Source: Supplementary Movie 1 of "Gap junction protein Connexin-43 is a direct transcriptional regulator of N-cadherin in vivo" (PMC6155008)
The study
The authors use antisense morpholinos to knock down the gap junction protein Connexin 43 (Cx43) in Xenopus laevis embryos and test what it does in cephalic neural crest cells, which can migrate collectively.

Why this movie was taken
It is a chemotaxis assay on neural crest explants dissected from embryos (stage 18 in the methods) and cultured on fibronectin. Two panels side by side: left, control morpholino (label CMO); right, morpholino against Cx43 (label CxMO). In each, the round object labelled sdf1 at the top is a heparin acrylic bead coated with the chemoattractant SDF-1. Green is membrane-GFP and red/orange is nuclear mCherry, over a transmitted-light view. Magnification 10X; no scale bar. The movie legend gives 10 min between frames (the general methods say 5 min); 55 frames, no printed clock. The paper does not identify the dark band or the curved lines in the background.

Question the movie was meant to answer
How do control and Cx43-morpholino explants behave over time in the presence of an SDF-1 source?

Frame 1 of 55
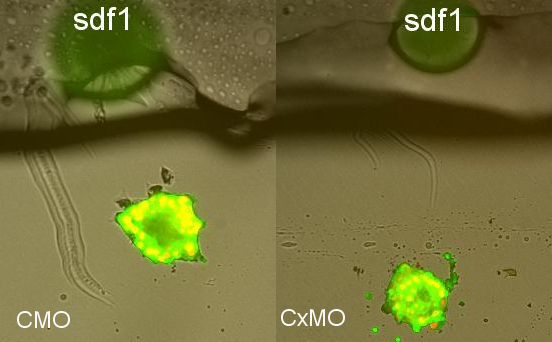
Each explant is a sheet-like cluster of cephalic neural crest cells, a population that in the embryo leaves the neural border and migrates as a group. The cells grip fibronectin through integrins and hold one another through cadherin contacts, chiefly N-cadherin at this stage. From other work, contact inhibition of locomotion suppresses protrusions between neighbours and directs them outward at the free edge, while SDF-1, acting through its receptor Cxcr4, stabilises those contact-driven protrusions (PMC2913244). Contact therefore helps the group read a gradient. Cx43 forms gap junctions and could also affect adhesion or motility independently of channel activity; the knockdown asks whether collective chemotaxis needs it.

Both groups are still near their starting state, with nuclear mCherry marking many closely packed cells. The control cluster is cohesive and angular, its corners probably drawn out by early attachment and spreading, with no clear bias toward the bead yet. The Cx43-morphant cluster is rounder, and membrane-GFP-positive cells or fragments lie beside it, including a short string off its bead-facing flank; these could reflect weak cohesion or simply dissection damage. It also starts about twice as far from its bead, so it may sense a weaker gradient. The gradient itself is invisible: the bead's glow does not report SDF-1 concentration.

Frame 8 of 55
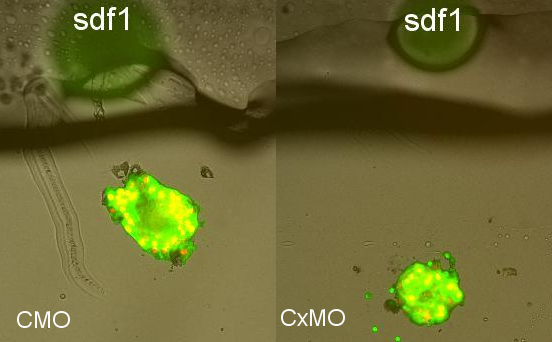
The control cluster has begun to polarise toward the SDF-1 source. For the first few frames its edge barely advances, then the bead-facing side pushes forward while a trailing corner pulls in, leaving it elongated with one end toward the bead. Probably Cxcr4 signalling is stabilising Rac-driven protrusions on that side, while cell contacts keep the cells moving as one.

Dark cells without visible membrane-GFP cling to the front and extend thin protrusions; they are probably unlabelled, pigment-bearing cells carried over from dissection. One touches the cluster, then separates and moves off sideways, which fits contact inhibition of locomotion, though a single event cannot prove it.

The Cx43-morphant cluster stays compact, becomes slightly rounder and shifts mostly sideways, gaining little ground toward its bead. It may be spreading or gripping fibronectin poorly, but its greater distance remains a confound. Its GFP-positive satellites mostly stay put, so they look more like rounded, inactive cells or fragments than cells dispersing.

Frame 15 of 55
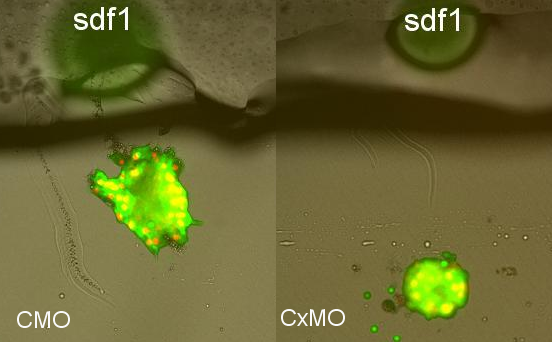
The control cluster is now advancing collectively toward the SDF-1 source, and its leading cells are flattening as they go. After a slow start the front moves faster and splits into two lobes, the larger one facing the bead, while the rear follows by a shorter distance. Nuclei at the front lie farther apart under thinner membrane-GFP signal, as expected if Rac-driven lamellipodia pull leaders forward on fibronectin while cell contacts keep followers attached. A lasting side protrusion shows that polarity is not absolute. The dark cell that had left sideways later turns toward the bead side, so it was not simply dispersing.

The Cx43-morphant cells briefly push out one lateral corner, retract it, and round into a smoother disc with little net advance. They can therefore still protrude, but probably cannot sustain grip or polarity. Rounding suggests that cohesion and cortical tension outweigh spreading, which argues against wholesale loss of adhesion. Distance from the bead could explain weak guidance, but less easily the poor spreading.

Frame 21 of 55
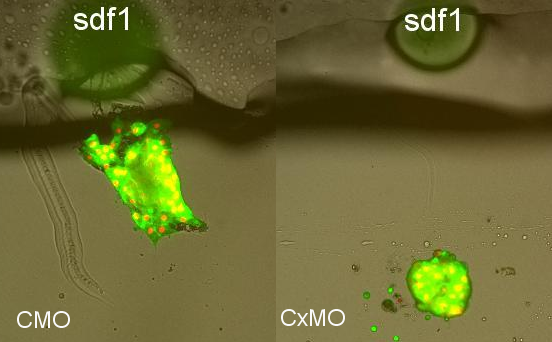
The control cells keep advancing toward the SDF-1 source, and the sheet stretches because its front gains ground about twice as fast as its rear. Both leading lobes now move toward the bead, including the one that had pointed sideways, so guidance is probably correcting its polarity. The cleft between them widens, and leaders at the central front are separated by thin membrane-GFP bridges; cohesion is loosening there without clear detachment. Rear cells also flatten and hold a pointed trailing corner alongside a pigmented cell, so slow release of fibronectin adhesions probably adds to the stretch. Refocusing late in the interval exaggerates how distinct the nuclei look.

The Cx43-morphant cluster stays compact and hardly approaches its bead. Most of the bumps on its bead-facing edge are the string of membrane-GFP-positive fragments that lay there from the start, now partly covered and still fixed in place. One nucleus appears briefly beside that string in the last frame, so a cell may be reaching onto it, but no broad lamella follows. The other satellites also remain in place, again arguing against dispersal.

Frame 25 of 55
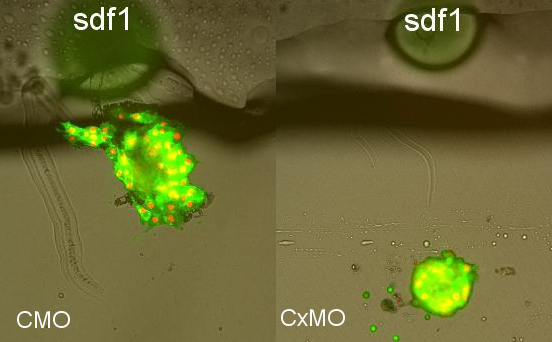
The control cells are still moving toward the SDF-1 source, but the sheet no longer lengthens because the rear now keeps pace with the front. Its drawn-out trailing corner persists, then blunts by the last frame, probably as actomyosin contraction pulls old fibronectin adhesions free. Before that, the smooth, taut flank becomes scalloped with small protrusions, so flank cells are probably spreading outward where they have no neighbour, as contact inhibition predicts, rather than simply relaxing when the rear lets go.

The side lobe stretches mainly sideways on a narrowing neck of cells, weakening my earlier suggestion that guidance was correcting its polarity. Outward repulsion may be competing with attraction and cell adhesion, although the neck still holds. With the front near the bead, directional information may also be changing.

The Cx43-morphant cells remain a compact disc with no clear advance. Small edge projections shift around or come and go without maturing into a lamella, so some surface activity persists without productive traction.

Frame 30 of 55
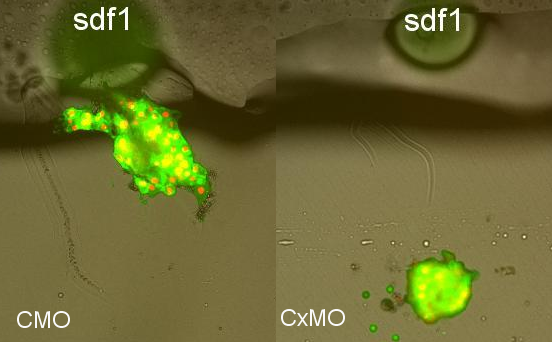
The control cells are closing ranks: the rear advances faster than the front, so the sheet shortens as its leading row arrives at the rim of the SDF-1 source. Trailing cells let go in steps, one rounds up at the edge, and membrane-GFP specks left behind early on are probably retraction fibres torn off fibronectin adhesions. Cells from the main body fill the cleft behind the leading row, showing that the earlier loosening was reversible, probably through retained cadherin contacts. The side lobe reaches outward until mid-interval, then shortens as its neck cells move up toward it and the bead, so it stays linked rather than breaking away.

Release is uneven. One rear corner stretches backward beside pigmented cells moving away from the bead; they may be pulling it, or it may simply be stuck. The scalloped flank straightens, so that outward spreading was brief.

The Cx43-morphant cluster gains no ground; its rear edge extends slightly away from the bead and its outline becomes more angular. The bead-facing knob is the fixed fragment the cluster has been resting against, not a new protrusion. A small spiky projection does persist on its flank, so some edge cells grip, but no lamella spreads from it.

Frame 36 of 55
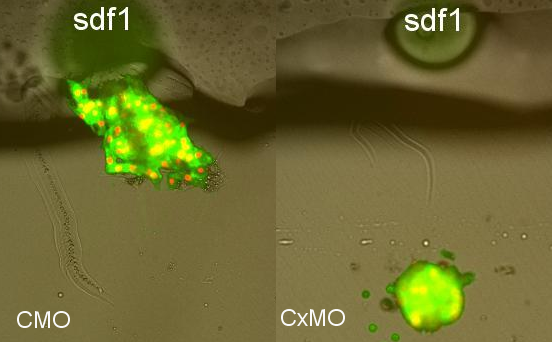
The control cells are regaining a shared direction. The side lobe first draws in sideways, then swings round and extends its tip toward the SDF-1 source while its base broadens against the main body. Guidance and pull through retained cell contacts have probably overcome the outward repulsion, so for now the lobe stays linked. The leading nuclei of the central front gain little, but a thin, broad fringe of protrusions spreads from them across the near side of the bead, some of it probably from pigmented cells.

At the rear, the backward-stretched corner shortens and its cells flatten sideways into a thin, broad sheet with well-separated nuclei. These cells probably let go of their old fibronectin adhesions, then spread into free space alongside the pigmented cells, so trailing cells stay motile too.

The Cx43-morphant cluster backs away from its bead by roughly a sixth of its width and pulls off the fixed fragment, which is uncovered where it lay at the start. Its footprint grows a little as it moves, although slight defocus may add to this, and the flank projection remains. The cells can therefore shift and grip locally, but what moves the group is not directed toward SDF-1.

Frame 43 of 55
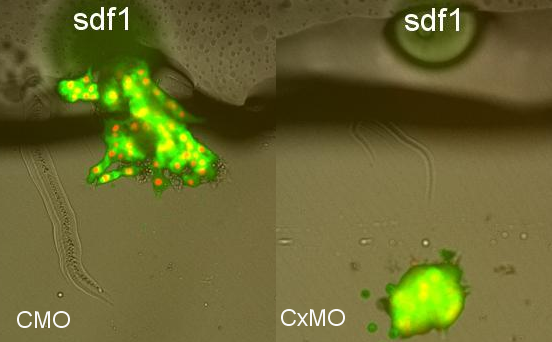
The control cells have moved in beneath the near side of the SDF-1 source but are losing cohesion. The central front pushes farther under the bead, while the side lobe pulls sideways and its neck thins until a clear gap opens midway, at about 6 h 30 min, although fine membrane links could remain. Its several cells stay together, so they leave as a small group. Meanwhile the body's centre thins, and rear cells stretch away from the bead as narrow strands with pigmented cells in the gaps; a flank cell also extends a long, thin protrusion outward. With the front at the source, guidance probably no longer aligns all cells, so contact inhibition and fibronectin traction outpull cadherin contacts.

The Cx43-morphant disc becomes angular and spreads slightly, chiefly through a corner facing away from its bead that covers two of the fixed satellites, with fine spikes along its edge. The flank projection first lengthens sideways, then swings up to touch the bead-facing fragment. Knockdown has therefore not abolished protrusion or grip, but the net shift is still away from SDF-1.

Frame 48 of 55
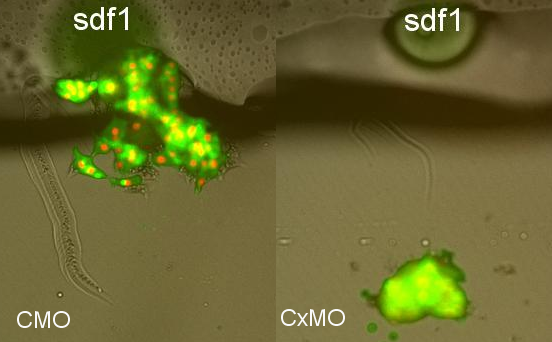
The control cells are now reorganising around the SDF-1 source more than advancing. The front edges a little further under the bead, and the flank cells withdraw their long outward protrusion, swinging up beside it as a thin column. The rear mass lags, so the sheet narrows to a waist, probably because leaders and followers pull on fibronectin in different directions. Trailing cells keep exchanging neighbours: one backward-stretched cell rejoins the sheet while another reaches outward, and the two rear strands become a small group held by thin bridges. The separated side lobe stops moving away and makes contact with the isolated cell beside it, though a gap to the main body remains.

The Cx43-morphant corner facing away from the bead withdraws, uncovering a satellite that has been fixed there since the start, so that spreading was transient. The cluster widens sideways and shifts modestly toward its bead, its rear retracting about twice as far as its front advances, until it meets the fixed fragment again. The satellites stay put, so this movement is real. A thin, dim apron of membrane-GFP spreads from the bead-facing flank beside that fragment; it may be a small lamella, but contraction against local anchors could explain most of the shift, and neither shows chemotaxis.

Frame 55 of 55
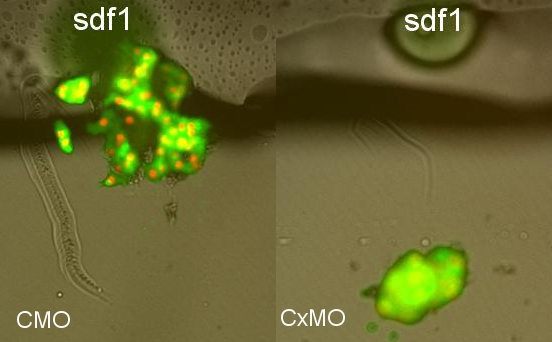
The control cells stay gathered around the SDF-1 source, but as an open network with detached groups. The side lobe's contact with the isolated cell was brief: the lobe rounds into a separate cluster while that cell rejoins the main front. The flank column also thins and apparently loses its link to the rear mass. A rear pair loses its bridge to the body and later moves toward the bead as a unit; in other work clusters of two or three such cells still follow SDF-1 (PMC2913244). Its neighbour moves out trailing a fine thread, then turns back and reattaches, which fits a shifting balance between contact repulsion and attraction or adhesion. The lagging rear mass withdraws its trailing spike and compacts forward, while a pigmented cell leaves in the opposite direction.

The Cx43-morphant cluster extends a rear-side corner, retracts it, and covers the fixed bead-facing fragment, ending larger and two-lobed after creeping toward the bead by only about a tenth of its length. Its cells hold together and can spread, but do not sustain directed traction. This pair suggests Cx43 supports collective chemotaxis; single Cx43-morphant cells filmed in the same study still spread and crawl, so the defect may lie in how the group moves. The greater starting distance still limits the comparison.

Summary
Neural crest cells migrate as a group by gripping fibronectin while cell contacts hold them together. From other work, contact inhibition directs protrusions outward and SDF-1–Cxcr4 signalling stabilises them, so cells in contact follow the gradient far better than single cells (PMC2913244). Times assume 10 min per frame; at 5 min they halve.

The control cells polarised toward the bead by about 1 h 10 min (frame 8). By 2 h 20 min they were advancing collectively, with flattened leaders and followers in tow. The sheet stretched, then shortened as the rear caught up (4 h to 4 h 50 min) and its front arrived at the bead's rim. A side lobe separated at about 6 h 30 min, and by 7 h the front lay beneath the bead's near side. By 9 h the cells formed an open network with detached groups around the source.

The Cx43-morphant cells rounded into a compact disc by 2 h 20 min. They drifted slightly toward the bead until 4 h, back until 7 h, then forward again, for a net approach of about a fifth of their width; the control body moved more than one width. Small projections came and went, and after 4 h the footprint grew by roughly a third to a half, partly perhaps by defocus, ending as a two-lobed mass. The fragments beside them never moved.

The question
This movie answers the question partly. Control cells travel collectively to the SDF-1 source (frames 1, 15 and 30), then remain around it while losing cohesion (frames 43 and 55). Cx43-morphant cells stay together, spread late and without a broad lamella, and do not sustain movement toward their bead (frames 15 to 55).

The difference in behaviour is clear, but its cause is not. There is one explant per condition, the morphant starts about twice as far from its bead, and the gradient is unseen. Poor health, poor attachment or an off-target morpholino effect could contribute. Without a no-SDF-1 condition or Cx43 rescue, the movie cannot separate failed sensing from failed group movement.

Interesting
First, the morphant group is nearly immobile, yet single Cx43-morphant cells in the study's companion movie spread and crawl about as fast as controls. Failed SDF-1 sensing alone should let the explant spread radially, as explants do with a blank bead or blocked Cxcr4, and N-cadherin knockdown makes crest cells disperse faster (PMC2913244). This compact disc matches neither. Perhaps cells in contact cannot polarise outward or let go of one another; in mouse fibroblasts Cx43 supports polarity through microtubules, apparently without needing its channel (PMC3194834). An unhealthy explant is not excluded. The weak group movement is clear, its cause a guess. Matched bead distances, no-bead explants, N-cadherin staining and rescue with channel-dead Cx43 would help.

Second, control cells fragment around the source, and some small groups stay together while single cells reattach. A flattened or saturated gradient may let contact repulsion outpull adhesion, but prolonged culture could do the same. The fragmentation is clear, its cause a guess. Moving the bead late, or imaging N-cadherin and Rac activity, would test this.

Third, pigmented, apparently unlabelled cells lead, accompany and later leave the control cluster. They may be passengers, repelled neighbours or cells that pull on it. Their movement is clear, their identity and influence uncertain. Lineage markers and laser ablation would test both.

